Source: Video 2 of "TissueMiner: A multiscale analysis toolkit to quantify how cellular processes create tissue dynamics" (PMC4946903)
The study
The authors present software that stores segmented and tracked cells from long time-lapse movies of epithelia and relates cell behaviours (division, rearrangement, shape change, extrusion) to changes in tissue shape. They demonstrate it on the Drosophila pupal wing, comparing vein and inter-vein regions.

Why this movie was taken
It illustrates following chosen groups of cells through time. A wild-type pupal wing is imaged live at 25°C; cell outlines are grey (E-cadherin::GFP knock-in). Blue is not a fluorescent marker: it is a computer overlay on regularly spaced, vertical stripe-shaped regions, whose cells are followed using tracking and lineage data. Cells near the segmentation edge or passing in or out of view are filtered out of such regions. Single panel. The printed clock runs from 0.0 to 16.9 h over 201 frames (about 5 min apart); zero is probably about 15 h after puparium formation, but this is not stated for this file. No scale bar is visible in the frames seen.

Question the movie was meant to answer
How does the tissue deform over time, and does this differ between places in the wing?

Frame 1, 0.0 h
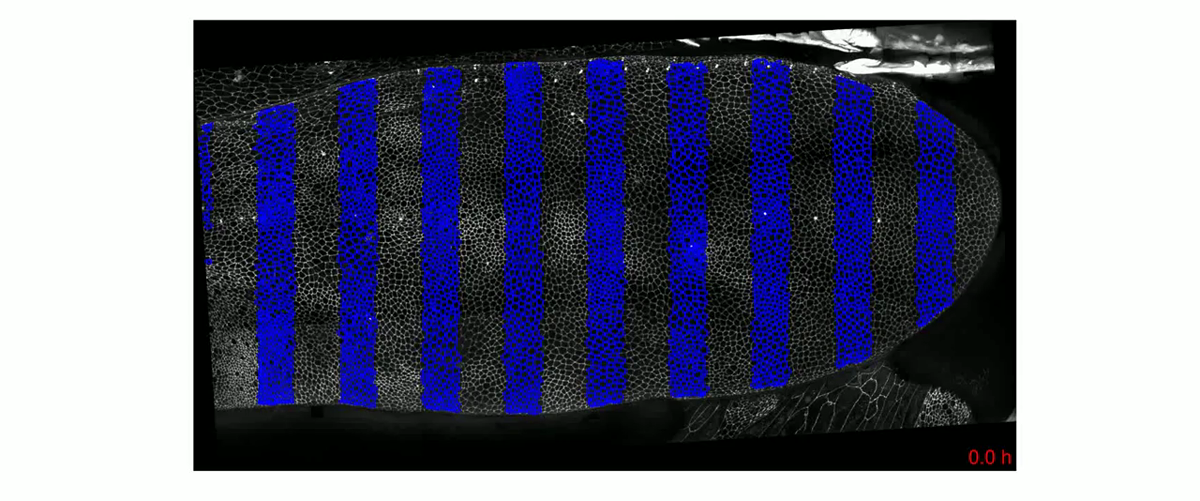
The pupal wing is a sheet of epithelial cells joined by adherens junctions, where E-cadherin holds neighbours together and links to contractile actomyosin. E-cadherin::GFP therefore outlines each cell's apical face. The field probably includes the hinge, at the level of about the first three cohorts, as well as the blade. From other work, the hinge contracts during these hours and pulls on the blade, while the extracellular matrix protein Dumpy tethers the blade margin to the overlying cuticle (PMC4574473). The resulting tension lengthens and narrows the blade as cells stretch, divide, exchange neighbours and are occasionally extruded. The tracked stripes, running from anterior to posterior, mark cohorts whose descendants will show how much each place shears, widens or moves.

At the start the blade is still broad and rounded at its tip, and the straight stripes are only the reference state. Most blade cells are compact polygons without a strong shared elongation, though apical size varies: the proximal-posterior corner is packed with much smaller cells. Scattered larger, rounder cells may be preparing to divide. Bright spots along one margin and in a row along the wing's long axis are probably sensory-organ cells, which would make that margin anterior and the distal part of the row vein L3. Another bright spot, in the sixth cohort, sits slightly posterior to that row. Veins are not yet clearly distinct from inter-vein tissue.

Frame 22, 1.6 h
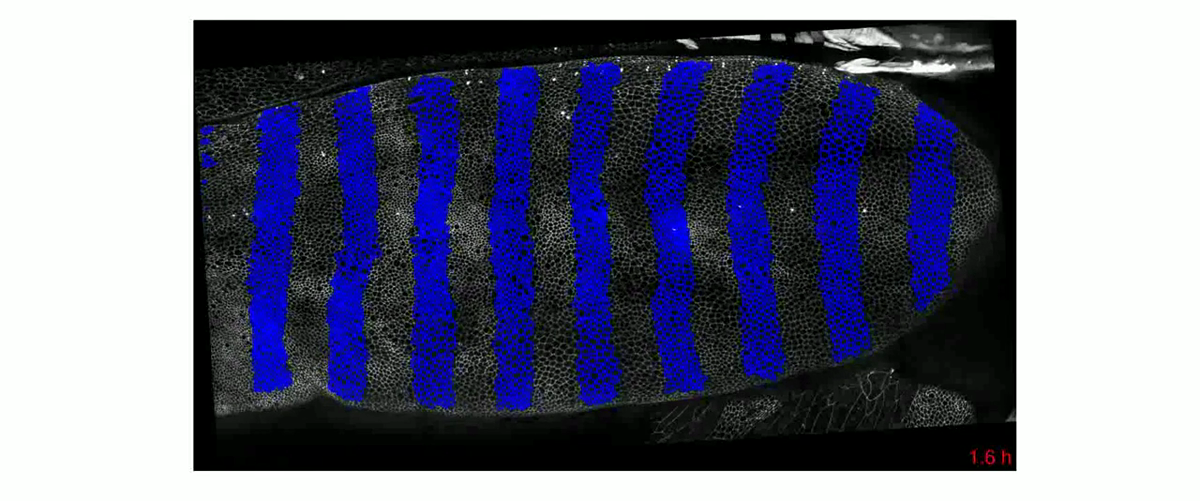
The blade has started to deform, with its interior drawn toward the hinge while its edges hold. The stripes barely change for the first half hour, then bow steadily: in the mid-to-distal blade their centres, and the probable L3 sensory cells, move proximally, while the ends near both margins lag and the tip stays put. This fits hinge contraction pulling on a margin tethered by Dumpy, though the movie shows neither force directly. The central hinge itself hardly moves yet, so tissue between it and mid-blade shortens along the proximal-distal axis while tissue nearer the tip lengthens. The most proximal cohorts also lose about 4–5% of their anterior-posterior length, as expected if the hinge is starting to contract.

The posterior margin draws inward at hinge level, forming a notch, probably where contracting tissue pulls against a better-anchored stretch of margin.

Many apices become smaller and stripe edges more ragged, most clearly proximally. Divisions without full regrowth probably contribute: the study's lineage map of this wing has over half of central hinge cells, but fewer blade cells, already divided once. Blade cells show no obvious shared elongation yet.

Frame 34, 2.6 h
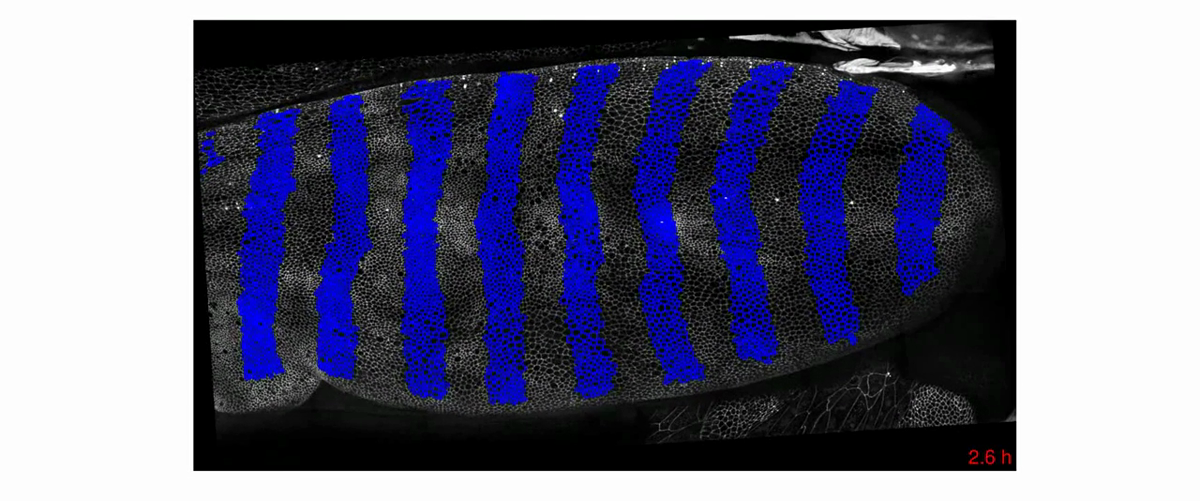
The hinge-directed flow continues steadily and now includes the proximal cohorts that had lagged. Mid-blade and distal cells, including the probable L3 sensory cells, keep moving proximally and also drift anteriorly. The outermost cohort joins them while the tip barely moves, so tissue just inside the tip is stretching, as expected if it is still anchored.

Posterior stripe ends shift anteriorly while anterior ends move less, so cohort narrowing is uneven; the second, beside the notch, loses almost 10% of its anterior-posterior length. Unmarked tissue widens between those ends and the posterior edge, probably because margin cells roll into view, so the blade outline narrows less than the cohorts do. The notch deepens into a cleft, strengthening the case for a local difference in anchorage or pull.

Proximal-posterior cells become smaller and more crowded, while large, rounded apices remain scattered among them. This fits continuing divisions plus compression as the hinge contracts.

Blade cells are beginning to elongate together along the proximal-distal axis, most visibly near the anterior margin of the distal half. Stretch is the likely cause, although in other work cells also elongate partly by their own active behaviour (PMC4574473).

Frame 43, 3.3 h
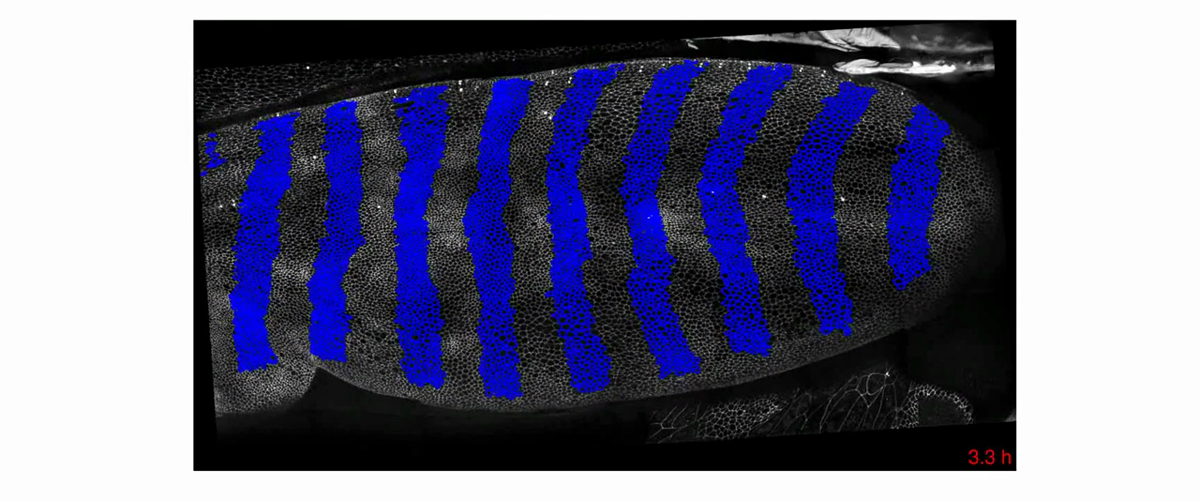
Cells across much of the blade now stretch together along the proximal-distal axis, visible as aligned, elongated apices in the anterior distal blade. The hinge-directed flow carries them steadily: the fifth and sixth cohorts move fastest at their centres, while the most proximal cohort moves only about half as fast, so tissue between them keeps shortening. The likely L3 sensory cells slide toward the hinge, the most distal one less than its neighbours. With the tip fixed, the gap between it and the outermost cohort widens, so distal tissue is still being stretched, consistent with an anchored tip.

Narrowing is strongest beside the cleft, in the second cohort, which probably lies in the hinge. Its posterior end shifts clearly anteriorly, and anterior ends of the proximal stripes also edge inward, so narrowing there is no longer purely posterior.

In mid-blade, large, rounded apices become scarcer and small ones predominate. Most cells there have divided once in the study's lineage map of this wing, though many posterior cells have not. The study's rearrangement map shows neighbour exchanges oriented mostly along the anterior-posterior axis, against the tissue's lengthening, so at this stage they are not relieving the stretch.

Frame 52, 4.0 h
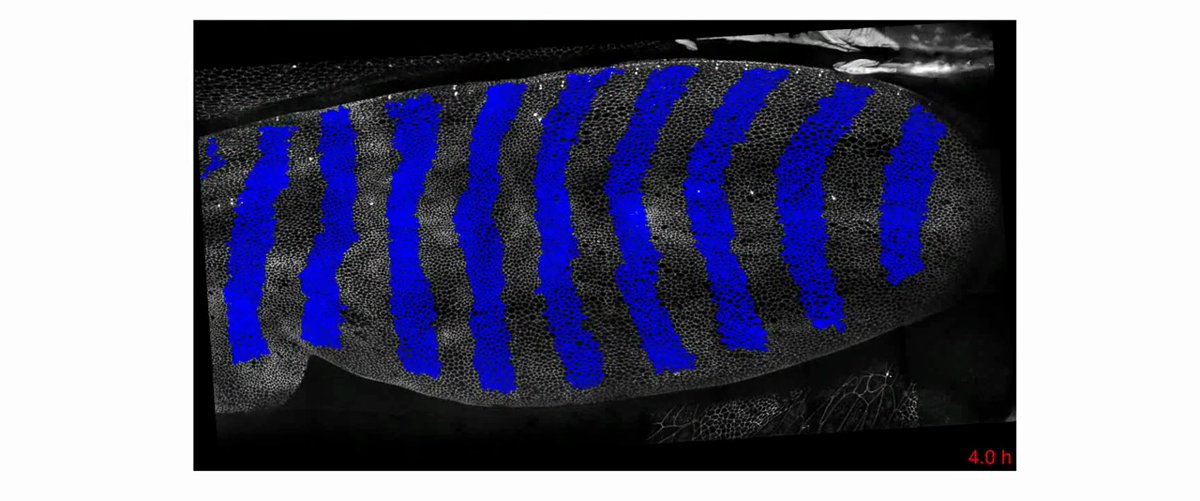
Narrowing of the hinge region is now two-sided. The anterior ends of the first three cohorts move posteriorly along with the adjacent margin, while their posterior ends move anteriorly. The two most proximal cohorts lose about 8% of their anterior-posterior length. Mid-blade cohorts narrow much less, so the wing tapers toward the hinge, and the cleft apex is drawn proximally and inward. This is probably hinge contraction itself, to which loss of apical area and cell rearrangement could both contribute.

The hinge-directed flow stays steady. The likely sensory cells in mid-blade move about twice as far as the one in the hinge, and the most distal one on L3 lags. Proximal shortening therefore continues. Stripe centres also outrun their posterior ends in the distal half, deepening the bow around L3, as expected if the margin resists the pull.

Blade cells become more elongated along the proximal-distal axis, as expected when tissue held at the margin is pulled from the hinge. Large, rounded apices persist in scattered patches, so division is probably not over.

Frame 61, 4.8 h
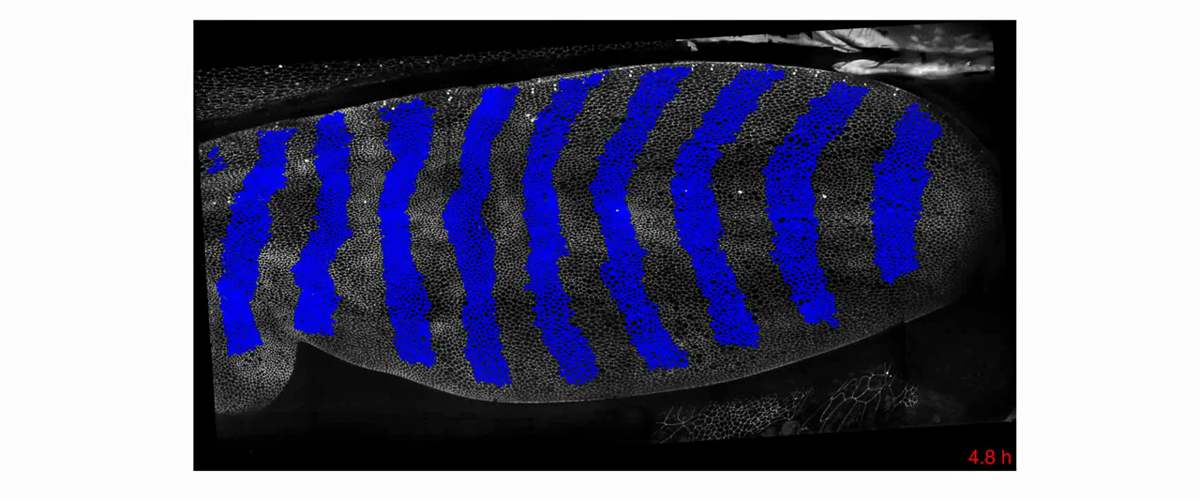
The blade keeps flowing toward the hinge at a steady pace. The likely sensory cells in mid-blade again move two to two and a half times as far as the one in the hinge, so the tissue between them keeps shortening along the proximal-distal axis. The most distal one lags slightly and the tip holds, so distal tissue keeps stretching. The second cohort, beside the cleft, loses about 7% of its anterior-posterior length. The third and fourth lose progressively less, and distal cohorts barely narrow. This gradient fits a contracting hinge, with part of the change probably absorbed by apical shrinkage or neighbour exchange.

Blade cells continue to elongate along the proximal-distal axis; in the study's shape map of this wing, their elongation has reached about twice its starting value, so the stretch is carried visibly by the cells themselves.

In the sixth cohort, the close bright points slightly posterior to the L3 row travel with the tissue. Their E-cadherin::GFP persists beneath the tracked-region overlay, as expected for cells of a sensory organ. Many posterior mid-blade apices look smaller, consistent with recent divisions.

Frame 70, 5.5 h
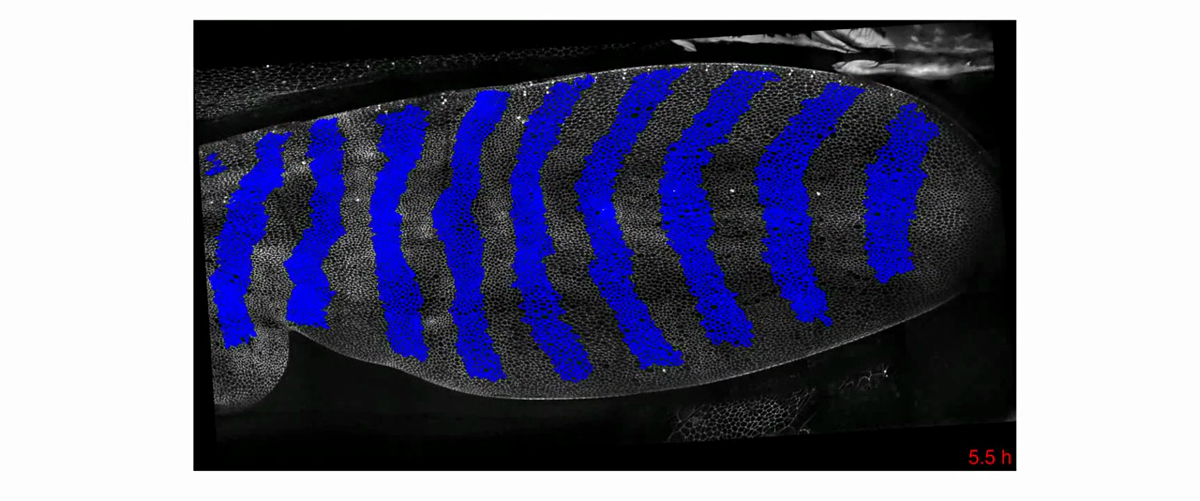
The hinge-directed flow continues without pause. The probable sensory cells in mid-blade move up to nearly twice as far as the one in the hinge, so the tissue between them keeps shortening. The sixth cohort moves furthest, while the outermost moves about half as far and the tip barely shifts, so distal tissue keeps stretching.

Narrowing remains graded: the first two cohorts lose about 5–6% of their anterior-posterior length, the fourth about 3%, and the outermost almost none. The cleft apex again shifts proximally and anteriorly with the second cohort's posterior end, as expected if the contracting hinge draws it in.

Cells across most of the blade are now clearly elongated along the proximal-distal axis, less so close to the tip. The bright points in the sixth cohort keep pace with their surroundings and remain a likely sensory organ, since an extruding cell would be lost from the sheet. Large, rounded apices remain scattered posteriorly. The study's lineage map of this wing shows second divisions under way in the inter-vein blade, so these are probably cells rounding up to divide.

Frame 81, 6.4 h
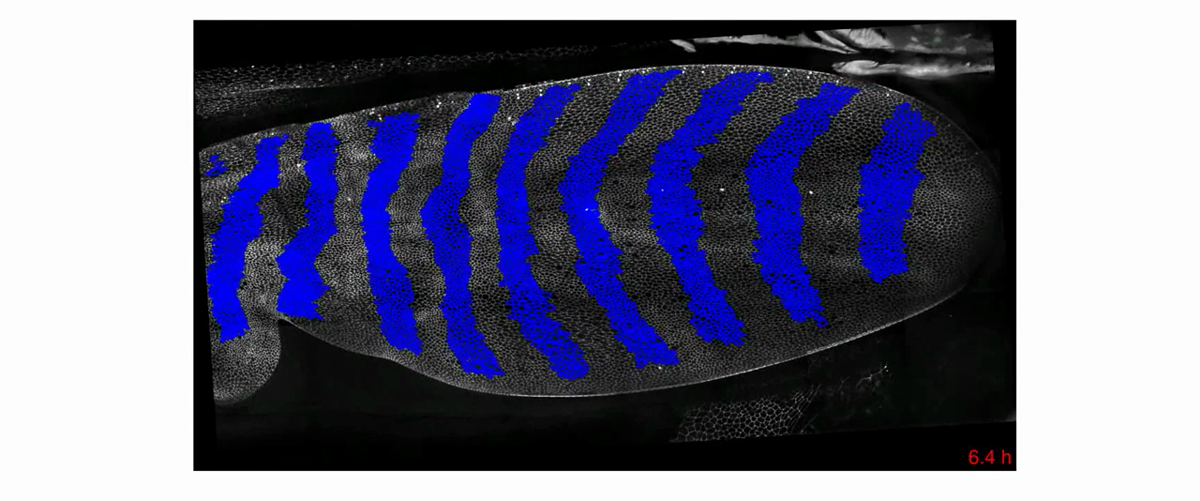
The hinge-directed flow remains strong and keeps mid-blade apart from its neighbours on both sides. The bright pair in the sixth cohort, slightly posterior to the L3 row, moves about twice as far as the likely sensory cell in the hinge, so tissue between them keeps shortening. The sixth cohort also outruns the next sensory cell distally, so stretching extends from the fixed tip well into the distal half of the blade.

Narrowing remains strongest in the hinge region: the second and third cohorts lose about 6% of their anterior-posterior length, the fourth about 2–3% and the outermost almost none. The cleft apex keeps moving toward the hinge and anteriorly.

Blade cells, especially posterior ones, are strongly elongated along the proximal-distal axis. In the study's rearrangement map of this wing, the earlier anterior-posterior bias of neighbour exchange has now roughly cancelled out, so cell stretching rather than rearrangement still carries much of the lengthening.

Fewer large apices remain in posterior mid-blade, but divisions are not yet over: the lineage map shows a second round spreading rapidly through the inter-vein blade during this interval.

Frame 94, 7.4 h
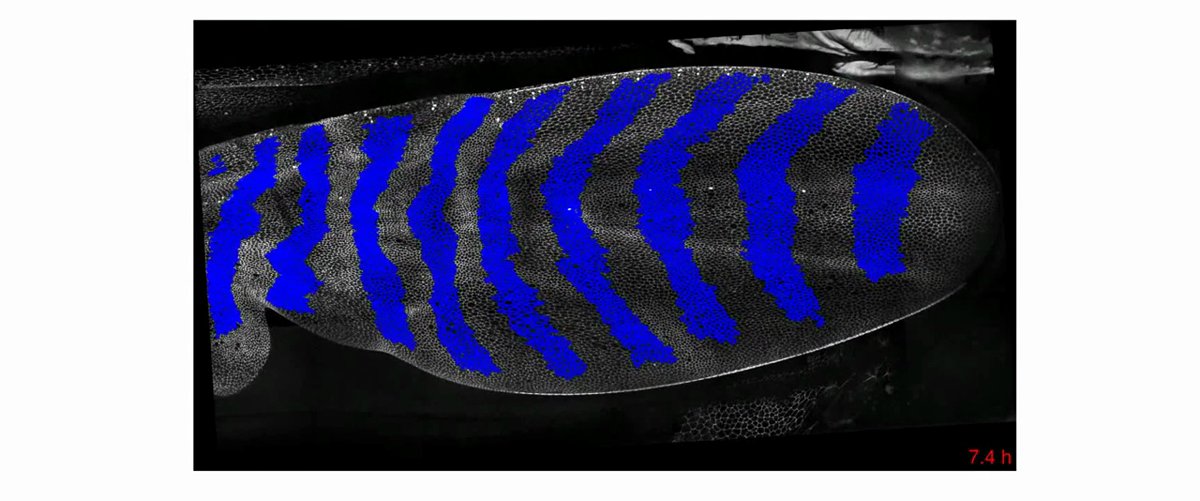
Cell elongation along the proximal-distal axis is now near its peak in the blade, strongest in the posterior inter-vein regions, where cells appear as aligned, narrow outlines. This is what a pull from the hinge against an anchored margin should produce, and other wild-type wings peak at a similar age (PMC4574473).

Veins are also beginning to stand out while the blade keeps being drawn toward the hinge. Faint bands of stronger E-cadherin::GFP and tightly packed apices extend toward the margin: one follows the sensory-cell row, probably L3, a sharper one lies posterior to it, perhaps L4, and a broader one near the posterior margin is perhaps L5. The sharper band fits vein cells shrinking their apices, although ridging of the sheet could also brighten it. It leads back toward the bright pair in the sixth cohort, which may lie on a crossvein.

The fifth and sixth cohorts move fastest at their centres while both ends lag, so the bow deepens. Tissue proximal to them shortens, and tissue from the sixth cohort to the fixed tip stretches. Hinge narrowing eases, to about 4–5% in the second cohort and 2–3% in the third and fourth, although the cleft still advances.

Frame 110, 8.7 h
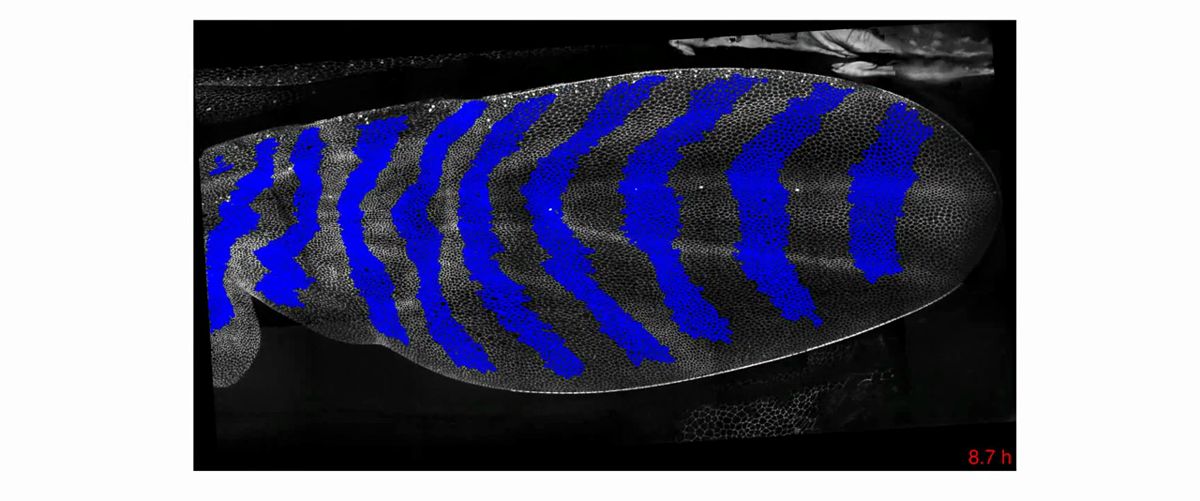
The hinge-directed flow stays steady, and proximal shortening now falls mainly between the first and third cohorts, in the hinge. The second moves about 60% as far as the fourth, whereas the fifth and sixth travel together and fastest. Distally, movement falls off progressively to the still tip, so stretching is spread through the distal half. Posterior stripe ends in the blade move little, deepening the bow, as expected from margin tethering. Narrowing remains slow, about 4–5% in the second cohort and 2–3% in the next two, and the cleft advances.

Cells near the tip are already rounding up while those in the posterior mid-blade stay clearly elongated. Distal tissue is still lengthening, so something other than cell stretch must now supply it. The study's rearrangement map of this wing shows neighbour exchanges turning along the proximal-distal axis, which would do so.

The probable L4 band sharpens where it leaves the bright pair, probably as provein cells keep compact apices while inter-vein cells contrast more strongly. Adult wings carry three campaniform sensilla on L3 and one on the anterior crossvein (PMC7252329). The three aligned points and the posteriorly offset pair fit that pattern. Large apices become scarcer posteriorly, suggesting fewer divisions.

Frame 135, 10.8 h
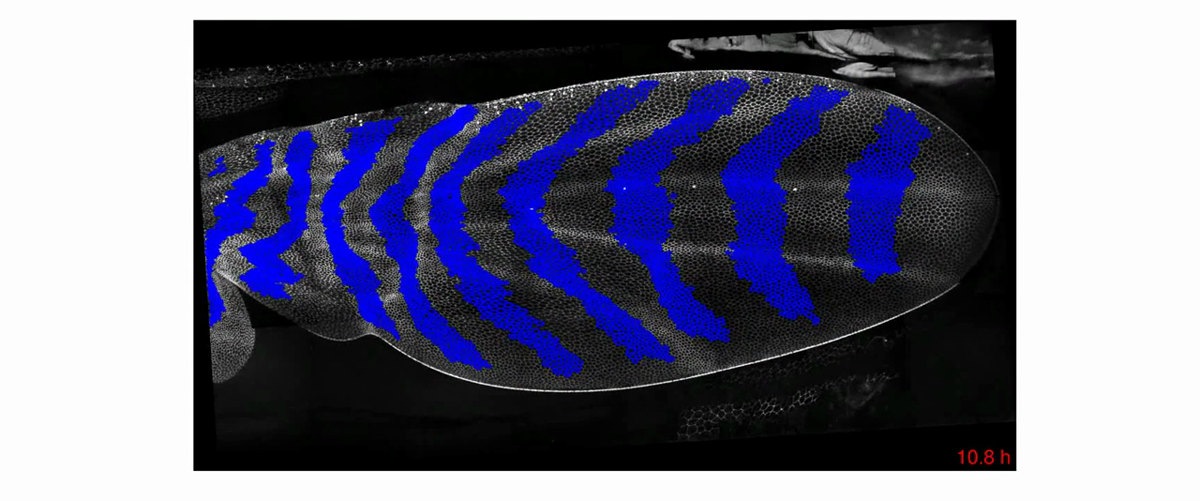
The stretched blade cells are now relaxing while the blade keeps lengthening. Inter-vein cells in the distal half lose much of their proximal-distal elongation, although those in the posterior proximal blade stay elongated. Neighbour exchange oriented along that axis, strong in the study's map of this wing, probably takes over the lengthening (compare PMC4574473).

The hinge-directed flow persists, but the fourth and fifth cohort centres now slightly outrun the crossvein pair in the sixth. The second cohort moves about half as far, so shortening is concentrated within the hinge, most of all between the second and third. Movement falls off from the sixth cohort to the nearly still outermost one, so the distal half keeps stretching. The second cohort loses about 6% of its anterior-posterior length over two hours, nearly the same rate as before.

The margin is being sculpted. The cleft is drawn farther proximally, while a second posterior notch deepens beside the third cohort and leaves a rounded lobe between them, possibly the future alula. The anterior margin indents near the fourth cohort. A bright, tightly packed arc runs between these two indentations and probably marks the hinge-blade border. Uneven anchorage, compression-driven buckling, or both could cause the indentations. The probable L4 and L5 bands remain distinct.

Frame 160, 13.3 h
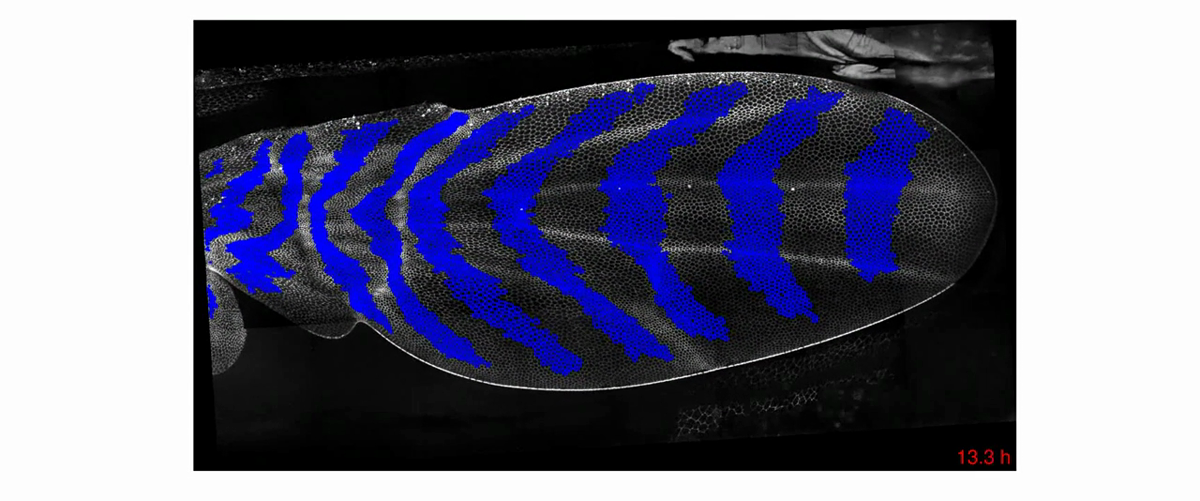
The hinge-directed flow is waning in the outer blade while it persists in the hinge and adjoining blade, as would be expected if hinge contraction is tapering and its effect is becoming more local. The crossvein pair makes much of its small advance in the first hour and then slows, and the L3 sensilla beyond it barely move. The centres of the third to fifth cohorts travel nearly twice as far as the pair. Tissue between the fifth cohort and the pair therefore now lengthens slightly, while shortening is concentrated between the second and third cohorts, within the hinge. Narrowing has become slight, at most about 4%.

Distal inter-vein cells have returned almost to the compact, unelongated shapes they started with, while some elongation lingers in the proximal blade behind the crossvein. Continued neighbour exchange, still oriented proximal-distally in the study's map of this wing, is the likely route for that relaxation.

The margin continues to be sculpted: the notch beside the third cohort sharpens, setting off the possible alula, and the anterior indentation deepens beside a small hump.

L3 and the probable L4 sharpen, and the posterior band, probably L5, becomes clearer, consistent with provein apices staying compact as vein and inter-vein cells diverge.

